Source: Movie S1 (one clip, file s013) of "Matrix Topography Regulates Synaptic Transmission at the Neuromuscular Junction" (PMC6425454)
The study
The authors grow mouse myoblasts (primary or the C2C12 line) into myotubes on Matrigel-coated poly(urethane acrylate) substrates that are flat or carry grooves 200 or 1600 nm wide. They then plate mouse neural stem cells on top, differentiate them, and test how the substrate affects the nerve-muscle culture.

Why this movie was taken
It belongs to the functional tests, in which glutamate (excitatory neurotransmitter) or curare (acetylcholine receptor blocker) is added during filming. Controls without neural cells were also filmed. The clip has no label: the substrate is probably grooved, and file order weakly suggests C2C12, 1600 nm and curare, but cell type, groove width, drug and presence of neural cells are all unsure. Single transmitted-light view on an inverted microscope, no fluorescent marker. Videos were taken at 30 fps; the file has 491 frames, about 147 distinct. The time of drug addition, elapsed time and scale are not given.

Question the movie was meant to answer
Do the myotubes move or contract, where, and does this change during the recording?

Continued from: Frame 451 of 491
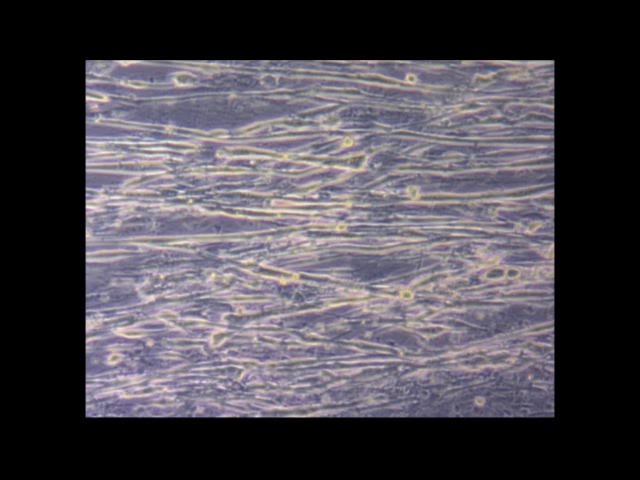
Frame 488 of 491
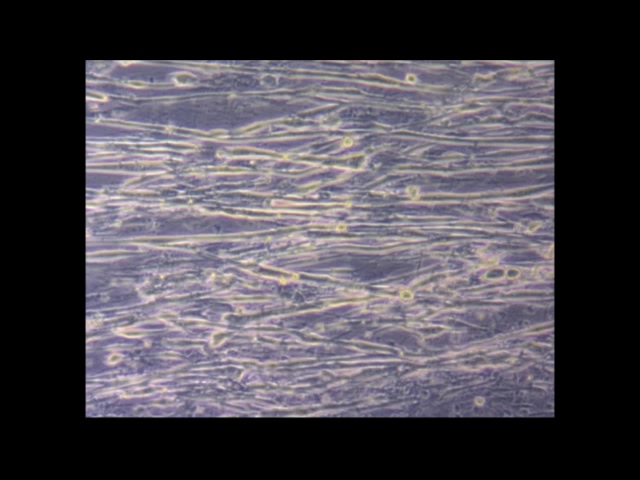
The shortened myotubes stay locked at their new lengths to nearly the end of the clip, with no relaxation, second contraction or rhythm over about 1.2 s if 30 fps holds. The knob left by the collapsed process keeps its blunt outline, the loop beside it stays reshaped, and the hooked myotube remains drawn in. The oblique myotube and the straight fibre by the lower cell-poor gap still give none of their earlier twitches. The loose granule keeps creeping slowly along the muscle axis, away from the knob, while the fibres and round cell around it stay still, so it is probably drifting in the medium.

The hold now lasts about 5 s. Before the wave these two fibres between them twitched about once a second, so 5 s without one is unlikely to be chance: the activity has stopped. Cells held in contracture, or inactivated after a strong depolarisation, would behave this way; so would cells whose receptors are blocked, though that would not explain the wave itself. The sequence of sparse twitching, disturbance, travelling contraction and silence therefore does not identify the drug. Only a nerve-free control, a vehicle addition and prior receptor block could show whether neurons drove any part of it.

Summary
Myotubes, formed by fusion of myoblasts, lie nearly parallel, consistent with contact guidance. Depolarisation should release calcium and shorten their sarcomeres along the cell axis; nerve drive would act through acetylcholine receptors. Times assume 30 fps and are loose, because a new image appears only about every six frames.

For about 8 s the sheet was sparsely active. An oblique myotube twitched four times (frames 49, 145, 235 and 247), its ends approaching by about 0.4 to 1.5% and recoiling within a few tenths of a second. A straight fibre by the lower cell-poor gap twitched more weakly at other times (near frames 19, 43, 109 and 193). Near 8.4 s (frame 253) contrast briefly dropped and loose material was swept away, and by 9 s (frame 271) the whole culture had shifted, probably from handling and possibly drug addition.

From about 9.9 s (frame 297) a wave of contraction crossed the sheet along the fibre axis in about 1.4 s. The hooked myotube drew in, the oblique one shortened by about 3%, and a thin process collapsed into a knob. Upper fibres largely sprang back; others stayed short through 16.3 s (frame 488), and no further twitch followed.

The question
Yes: some myotubes contract, and this changes during the recording. Frame 49 shows a single-cell twitch and frame 61 its recovery. Frame 271 shows a shared shift, not muscle activity. Frames 297 to 340 show the travelling contraction, and frames 391 to 488 a held state without twitching.

The movie answers this clearly for contraction and its timing. It cannot identify the drug or show that neurons were responsible. An excitant fits the wave better than a blocker; the later silence would fit block, contracture or inactivation. In another nerve-muscle culture, curare stopped twitching and glutamate increased it, but adding plain medium also briefly stopped it (PMC7599749).

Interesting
1. The contraction travels. Movement starts at one end of the field and advances at a steady pace, pulling relaxed cells toward the front. This is too slow for action-potential conduction along a fibre, so a stimulus carried by moving medium is likely; a calcium or mechanical relay is possible. Confidence is high in the order, low in the cause. Compare glutamate, vehicle and dish movement with calcium imaging, tracking flow with dye, with and without neurons and with curare given first.

2. Twitching stops after the wave. The two active fibres together twitched about once a second before it and not at all in the last 5 s. In two unlabelled companion clips from this study (files s011 and s012), local movement also dies away after a large sheet-wide movement. Confidence is high in the stop, low in the mechanism. Wash out the drug, stimulate the muscle directly, and measure membrane potential.

3. Recovery is uneven. Upper fibres recoil, the oblique myotube gives back about a quarter of its shortening, and the hooked myotube stays about a sixth shorter, with blunt tips. Sustained calcium or lost anchorage could explain this. Confidence is high in the pattern, low in the reason. Image calcium and adhesion markers, and try a myosin inhibitor before stimulation.

